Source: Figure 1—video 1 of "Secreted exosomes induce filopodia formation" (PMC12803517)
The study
The authors examine whether exosomes, small vesicles released when multivesicular endosomes (MVEs) fuse with the plasma membrane, have any relationship to filopodia (thin actin-rich protrusions) in cancer cells and neurons.

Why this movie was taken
It is part of the basic description, in otherwise unperturbed cells. Live HT1080 human fibrosarcoma cells stably express pHluorin_M153R-CD63-mScarlet; CD63 is an MVE/exosome marker. pHluorin (green) is dark at the acidic pH inside late endosomes and fluoresces at neutral pH, as after exposure to the outside medium. mScarlet (red) is insensitive to pH and reports the CD63 carrier wherever it is. In the merge, green plus red appears yellow. Three panels show the same field: pHluorin alone (grey), mScarlet alone (grey) and merged (colour). Confocal imaging with a 60x oil objective, cells on glass-bottomed dishes, one image every 10 s; the printed clock runs from 0 to 120 s. Scale bar 5 µm.

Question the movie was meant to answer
Where and when do the two CD63 reporter signals appear near the cell edge, and is there any relationship in space or time to changes in the shape of that edge?

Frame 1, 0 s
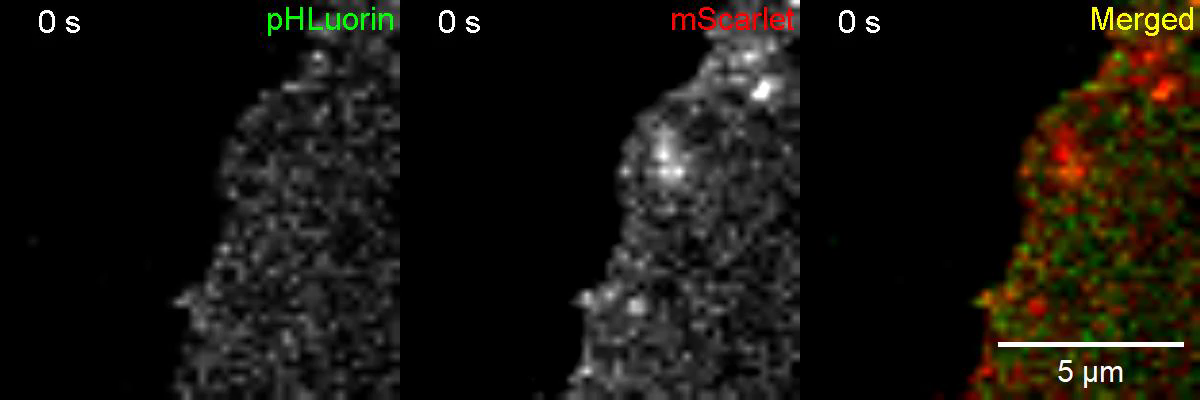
This HT1080 fibrosarcoma cell carries CD63, a tetraspanin that late endosomes sort onto the small vesicles budding into their lumen, making multivesicular endosomes (MVEs). An MVE can deliver its cargo to lysosomes for degradation or travel to the cell periphery, dock and fuse with the plasma membrane, releasing those vesicles as exosomes. In this type of reporter, pHluorin faces the acidic lumen, where protons quench it, and mScarlet marks the carrier throughout. Fusion should therefore appear as a sudden local pHluorin gain where mScarlet is already present. The experiment asks whether such events coincide with actin-driven changes at the edge, such as filopodium growth.

At the start, the CD63 compartments near the edge appear to be still acidic: mScarlet is concentrated in a cluster about 1 µm behind the bulging margin, with other spots deeper in the cell and near the lower edge, and none has a matching pHluorin focus. The cluster is probably several MVEs too close together to resolve. The faint, grainy pHluorin across the cell probably includes some CD63 already on the surface, though noise contributes. The margin is mostly smooth and bears no long filopodium; one short, pointed projection on the lower edge carries both signals weakly, so some CD63 there is probably at neutral pH.

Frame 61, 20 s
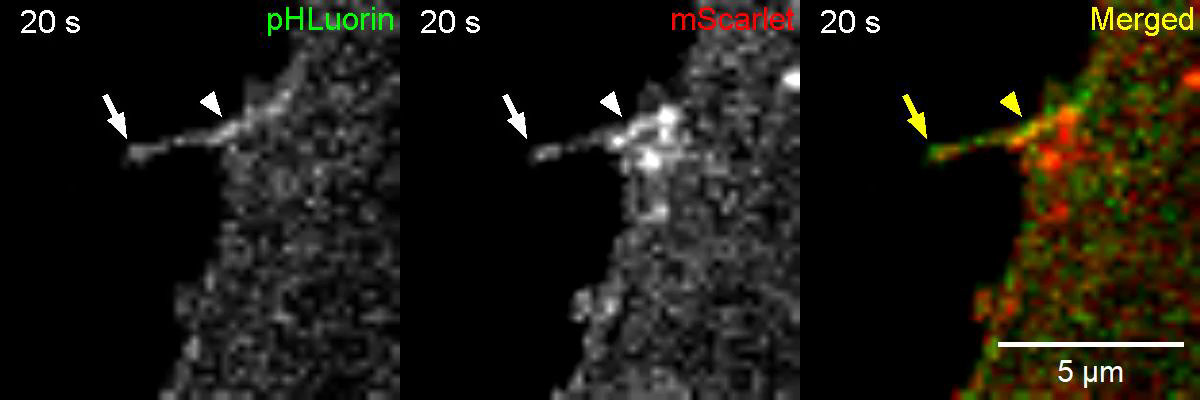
An MVE has probably fused at the bulging margin, and a filopodium-like protrusion then appeared at the same place. By 10 s a compact pHluorin focus had risen at the edge to about four times the cell average, over weaker mScarlet and just outside the CD63 cluster, as expected if an acidic lumen opens to the neutral medium. No protrusion stood there yet, but a second pHluorin streak with little mScarlet lay about 1.8 µm farther along the margin. In this cell line MVEs often travel to protruding edges and fuse there (PMC7190671).

By 20 s a thin process about 2.5 µm long extends from the focus, with both reporters along its shaft and at its slightly swollen tip. The neutral-pH line does not stop at the root: it runs about 2 µm on, just inside the margin, to where the streak had been, and meets an MVE carrying both reporters. This CD63 could be tetraspanin spreading in the plasma membrane, exosomes held on the surface, or both.

Growth within one 10 s interval means at least 0.25 µm/s, fast for actin polymerisation at a filopodium tip. The process may instead have lain along the margin or out of plane and swung outward. The rest of the cluster stays pHluorin-poor and apparently unfused. The order fits secretion preceding protrusion, but one event cannot show cause.

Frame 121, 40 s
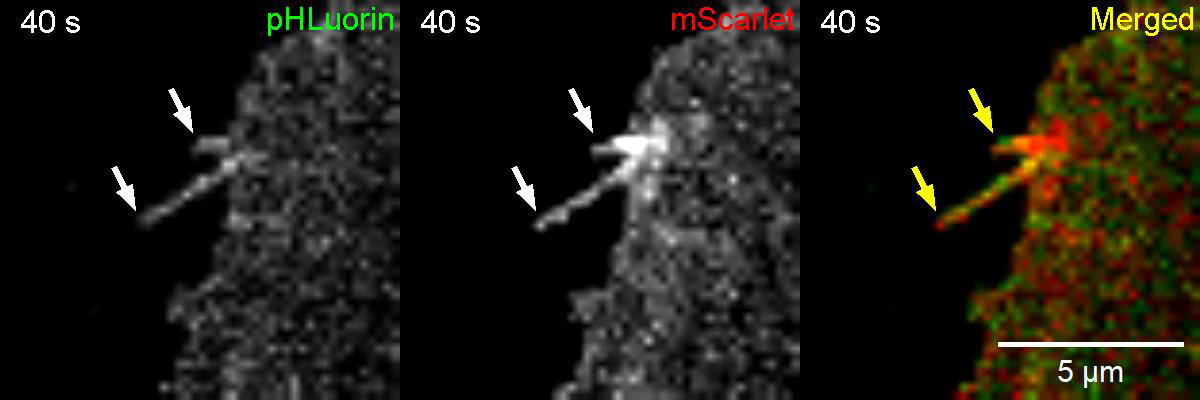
The cell now has two protrusions at its CD63-rich site. At 30 s a pHluorin-bright bulge, also carrying mScarlet, lies beside the first filopodium's base; by 40 s a second process about 1 µm long projects from that spot. The brightest neutral-pH CD63 then lies at the first filopodium's root, so it has probably spread or been carried along the membrane. Persistence from the earlier fusion is the simpler reading, because CD63-pHluorin fusion signals in HeLa cells lasted over 100 s on average (PMC5839777), but further secretion is not excluded.

The first filopodium stays roughly 2.5–3 µm long while its tip travels nearly 2 µm sideways. It does not simply pivot: the root also slides about 0.8 µm along the margin while the shaft turns about 20°. This suggests a stiff shaft, probably bundled actin, carried by cortical flow or by forces at its root; oblique filopodia of other cells also move laterally along the leading edge (PMC2910478). Such motion makes the earlier idea of an existing process swinging into view more plausible. Both reporters still line it.

MVEs, seen as strong mScarlet with little pHluorin, now pack against the new protrusion's root, so an apparently still acidic, unfused pool remains close by.

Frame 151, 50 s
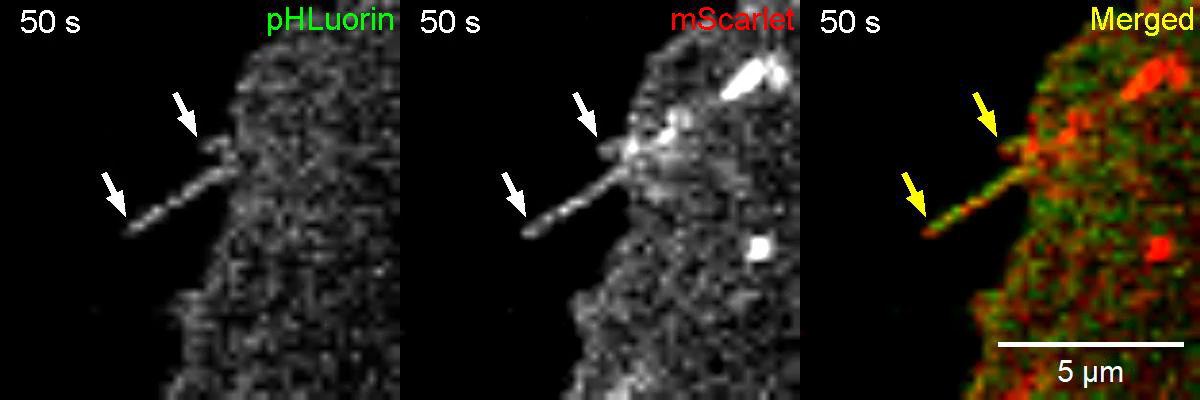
The MVE pool at the protrusion roots has thinned without a visible secretion event. The large mScarlet-rich mass has gone, leaving one small focus at the edge and a short chain of compartments leading inward. Fusion would be expected to raise pHluorin there, yet the base shows no new focus, so the MVEs more likely moved inward or out of the confocal plane. A fusion signal that came and went between frames is less likely, since CD63-pHluorin signals lasted over 100 s on average in HeLa cells (PMC5839777).

Large, pHluorin-poor MVEs now appear about 3–4 µm from the roots, one group elongated and roughly in line with the chain. Travel from the roots would need about 0.3–0.4 µm/s, plausible for microtubule motors, but these may be different endosomes entering the plane.

Both protrusions outlast the pool's dispersal. The first stays about 3 µm long and has almost stopped sweeping; the second stays about 1 µm long and looks more hooked. Both still carry the two reporters, so their neutral-pH CD63 persists without a large MVE cluster at the base.

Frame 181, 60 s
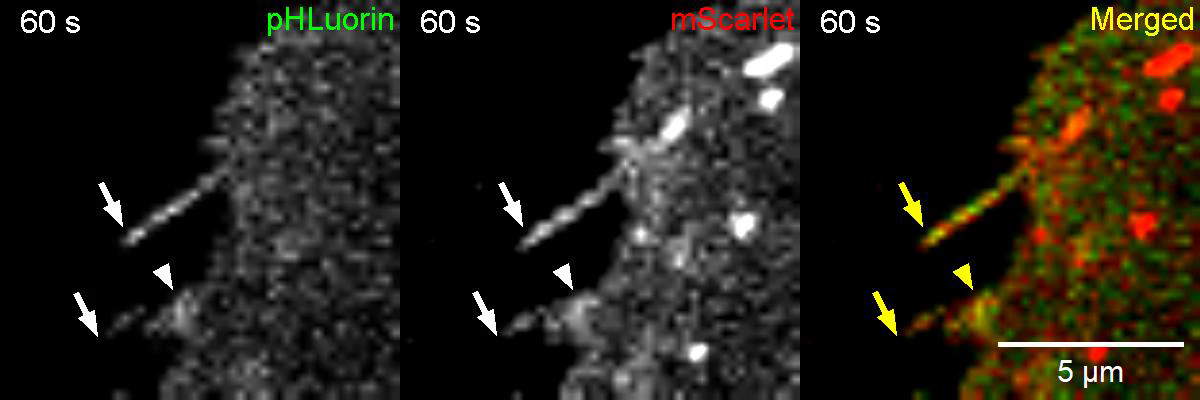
A second stretch of margin, about 4 µm along the edge from the first protrusions, gains neutral-pH CD63 and extends a process. It is not a fresh spot: the short projection present since 0 s, with both reporters weakly on it, stood here throughout. Now its pHluorin rises about 1.6-fold and mScarlet about 1.3-fold, and a thin process about 2 µm long bearing both reporters extends from it. Patch and process appear in the same interval, so their order is unresolved. Because both reporters rise and no obvious MVE lay here at 50 s, CD63 already on the surface may have gathered in a new membrane fold. Fusion of a carrier that arrived between frames or from outside the plane is about as likely.

The first filopodium persists at about 3 µm, still carrying both reporters, while the second has lost its hooked outline and is now a faint stub, probably retracting or tilting out of plane. Near their roots, the small mScarlet focus has dispersed without a pHluorin gain. An elongated, mostly pHluorin-poor MVE remains about 1.5–2 µm inward, so the pool has not withdrawn entirely.

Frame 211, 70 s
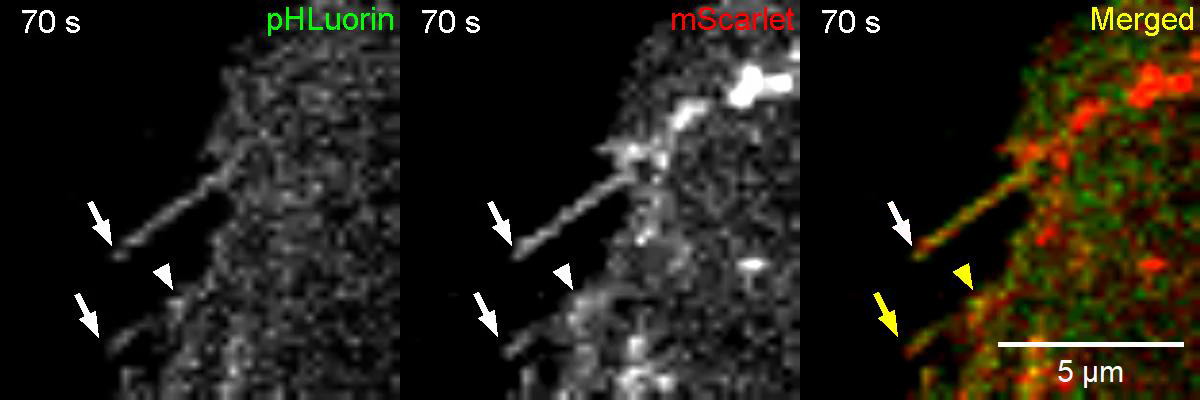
The MVE supply near the first filopodium's root partly rebuilds while the second site's signal fades. Two mScarlet-rich, pHluorin-poor foci newly lie within about 1 µm of the root. Farther in, the movement is mixed: the large deep group shifts about 0.5 µm toward the edge, the elongated MVE about 0.5 µm away from it, and another deep MVE lies farther off. Together they form a broken line to the root, as expected of MVEs on a shared microtubule track, but net outward transport is not shown and focal-plane shifts could contribute.

The first filopodium has lengthened by about 0.5 µm, or 0.05 µm/s. That matches filopodial extension measured in other cells (about 0.053 µm/s at room temperature, PMC5651867) and fits actin assembly at the tip; no new pHluorin focus at the root accompanies it.

At the second site, the pHluorin patch has shrunk to a small focus while the roughly 2 µm process persists, with both reporters along it. CD63 has probably spread through the membrane or entered the process; endocytosis and re-acidification, or focal drift, could also dim the patch. Three mScarlet spots newly lie about 2 µm behind it. One is pHluorin-poor, but two coincide with raised pHluorin, so they may be near-neutral endosomes or CD63 exposed on the surface above or below the plane.

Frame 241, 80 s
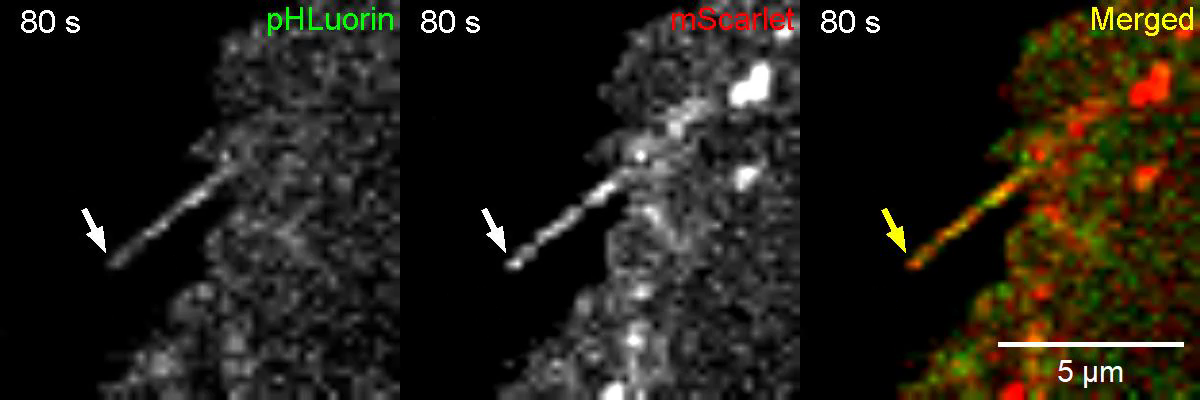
The second site's process has ended as a separate structure, while the first filopodium remains stable. Where that process stood, the cell edge now reaches about 1 µm farther out as a broad, ragged sheet containing a diffuse pHluorin patch with modest mScarlet. Advancing lamella probably absorbed the process, or it retracted as the sheet spread; a tilt out of plane is also possible. The patch could be neutral-pH CD63 inherited from the process or newly delivered by fusion.

The short process beside the first filopodium has not been lost: a ragged projection about 1 µm long, faint in both reporters, stands where the stub was, so the stub has regrown or come back into focus.

The first filopodium stays about 3.5–4 µm long, its tip shifting only about 0.3 µm, so its growth has slowed. mScarlet has become stronger and more beaded along the shaft and at the tip, with pHluorin also lining it. CD63 may be moving in from the root, though a better-focused shaft could look similar.

The MVE line to that root has faded near the edge without a pHluorin gain, weakening the idea of sustained delivery. Large, apparently acidic MVEs remain deeper.

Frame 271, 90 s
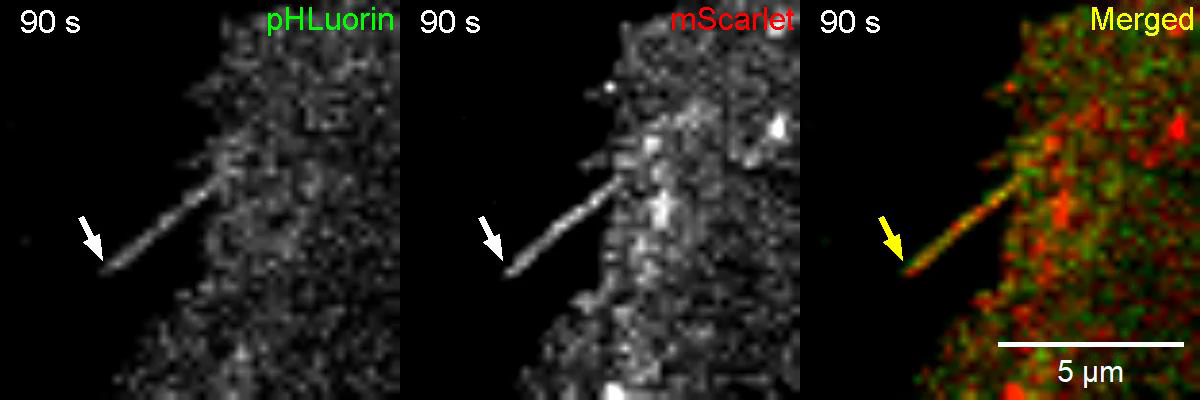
The MVEs have reorganised near the first filopodium's root, again without visible secretion. An mScarlet-rich, pHluorin-poor focus now lies about 1.3 µm behind the root, while one of the two large deep MVE groups has disappeared and the other is smaller and has shifted or been replaced. Outward transport over about 2.5 µm would need roughly 0.25 µm/s, reasonable for microtubule motors; however, a fainter CD63 streak already lay close to this spot, so local clustering or entry into the plane is equally possible.

The filopodium stays about 4 µm long while its tip moves only about 0.3 µm, so actin assembly and retrograde flow are probably near balance. Its mScarlet is less beaded, as if CD63 were spreading along the shaft.

Farther along the margin, an mScarlet focus without matching pHluorin sits at the base of a tiny new spike, perhaps an unfused carrier. At the second site, the pHluorin patch has dispersed and the sheet has drawn back slightly, so secretion there is not visibly sustained.

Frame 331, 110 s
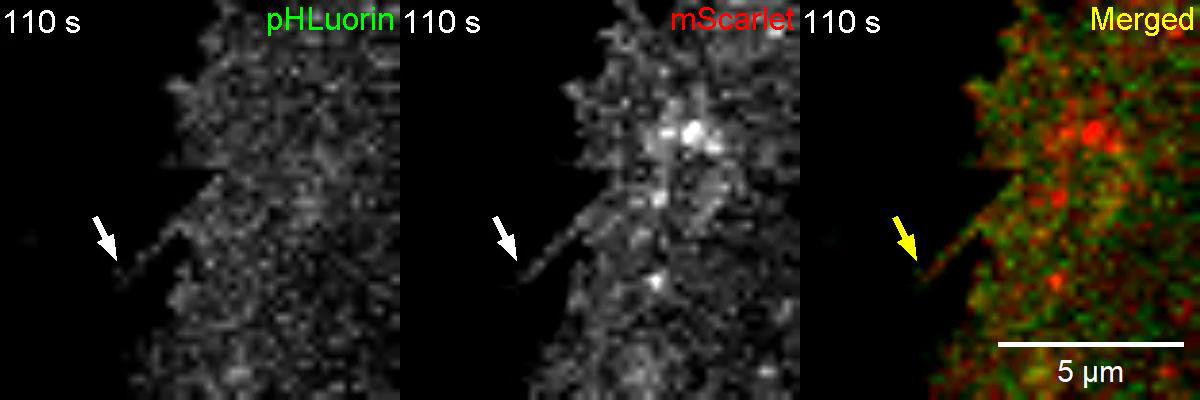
The advancing cell edge is now overtaking the first filopodium. Its free length falls from about 4 µm to 3.7 µm at 100 s and just over 2 µm at 110 s, yet the tip withdraws only about 0.5 µm. The main cause is the edge climbing more than 1 µm along one side of the shaft, probably by branched-actin assembly, with slight retraction or tilting adding to it. Both reporters dim on the shaft while the cell body does not, as if CD63 were draining into the cell membrane, although tilting out of focus would look similar. The short process beside it, still about 0.7–1 µm long at 100 s, is also nearly engulfed by 110 s.

At 100 s a compact pHluorin focus stands at the first filopodium's root, as strong as the second site's patch at 60 s, and is gone by 110 s. It has no mScarlet excess, so it does not look like an MVE that has just opened; CD63 collecting in folded membrane, or noise in pHluorin, remains possible. The MVEs lined up about 1–1.5 µm behind the margin stay pHluorin-poor and probably acidic. By 110 s the largest group sits about 1 µm farther inward, while two foci nearer the edge persist.

Farther along, the unfused focus leaves its spike without a clear fusion signal as the margin advances there too.

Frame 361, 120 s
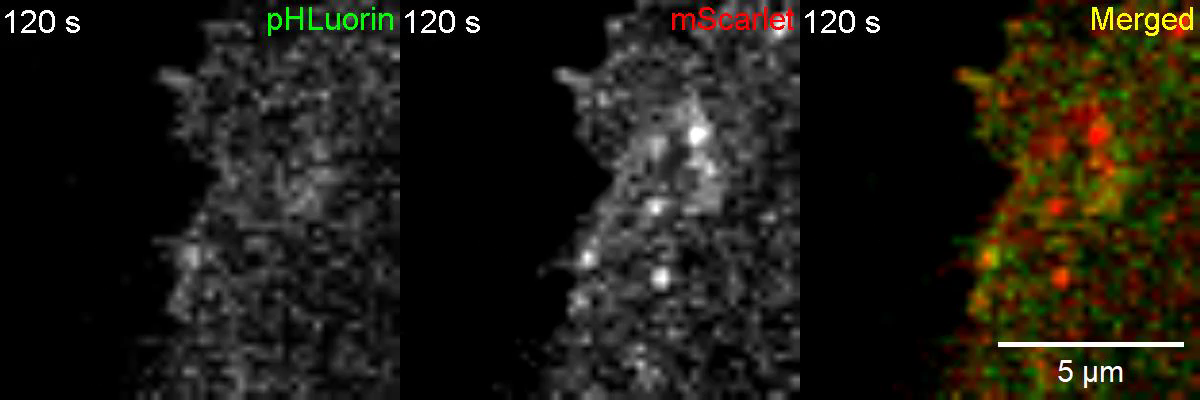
The first filopodium has ended as a long, straight process. In this interval the edge gains almost no net ground: it creeps forward near the filopodium's outer part but falls back up to about 0.4 µm around the old root. The remaining free shaft has therefore mostly retracted, swept aside or tilted out of plane rather than being overgrown. A faint strand about 1.3 µm long, richer in mScarlet, remains beyond the edge. Its tip lies within about 0.6 µm of the old one but its base is roughly 1 µm to the side, so this may be the filopodium swept sideways, or a new process. The short process beside it is gone too.

At the strand's base, a compact focus of pHluorin and mScarlet has appeared on the margin. An MVE may have fused there, but neither nearby mScarlet focus is a likely source: both stay within about 0.3 µm, apparently unfused. CD63 gathered from the lost shaft could explain it equally well.

Farther along, the short spike has grown by about 0.4 µm, consistent with actin assembly, and carries both reporters without a distinct pHluorin focus at its root. Neutral-pH CD63 thus recurs at protrusions, but their order varies or is unresolved, so this movie supports association rather than cause.

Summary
MVEs carry CD63 in an acidic lumen that quenches pHluorin; fusion with the plasma membrane exposes it to neutral medium and releases exosomes. At 0 s this HT1080 cell holds a cluster of apparently acidic MVEs about 1 µm behind a mostly smooth margin. At 10 s neutral-pH CD63 appears at that margin, probably by fusion, and by 20 s a filopodium-like process extends from the same place, continuous with a line of neutral-pH CD63 just inside the edge. A second, shorter process follows beside it by 40 s. At 60 s, about 4 µm along the margin, a small projection present since the start brightens and another process appears. The first filopodium moves sideways, then settles and reaches about 4 µm by 80–90 s, lined by both reporters, while acidic MVEs regroup behind its root (70 and 90 s). The second site's process merges into a sheet by 80 s; the short one shrinks to a stub at 60 s, regrows to about 1 µm by 80–90 s and is lost by 120 s. At 100–110 s the advancing edge overtakes the first filopodium, and the rest of its shaft vanishes by 120 s, leaving a faint strand beside a new focus carrying both reporters.

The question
Partly answered. CD63-rich carriers gather just inside the margin, and neutral-pH CD63 appears at the edge where protrusions form. At the first site the pHluorin focus (10 s) precedes the process (20 s), and a bright bulge (30 s) precedes the second process (40 s). At the second site the patch and process appear in the same interval (60 s), on a projection that already carried both reporters, so neither order nor fusion is established. The late spike (90–120 s) grows without a distinct root focus, a pHluorin focus at 100 s lacks matching mScarlet, and the 120 s focus appears as a filopodium is being lost. Space is therefore linked more clearly than time. Sampling every 10 s, one optical plane and one cell leave fusion itself, chance coincidence and cause unsettled.

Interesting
First, most of the MVE cluster disperses without a pHluorin rise (50 s) and acidic MVEs later regroup near the root (70 and 90 s). Fusion may be limited by docking rather than supply. Confidence is moderate: CD63-pHluorin fusion signals lasted over 100 s on average in HeLa cells (PMC5839777), so few should fall between frames, but events outside the plane would be missed. Fast TIRF imaging with volumetric tracking, with and without nocodazole, would test this.

Second, neutral-pH CD63 lines the first filopodium for over a minute. It could be tetraspanin in the shaft membrane or exosomes held on its surface. The persistence is clear; its form is not. Photobleaching the shaft, and immunogold electron microscopy of the same filopodium, would separate these.

Third, the first filopodium seems to be lost in two steps: the edge climbs along its side (100–110 s), then the remaining shaft retracts, sweeps aside or tilts away (120 s) with no net edge advance. Its actin and CD63 might be recycled into the edge. Confidence is low to moderate, because tilting could explain much of it. Volumetric imaging with an F-actin marker, with and without Arp2/3 inhibition, would test it.

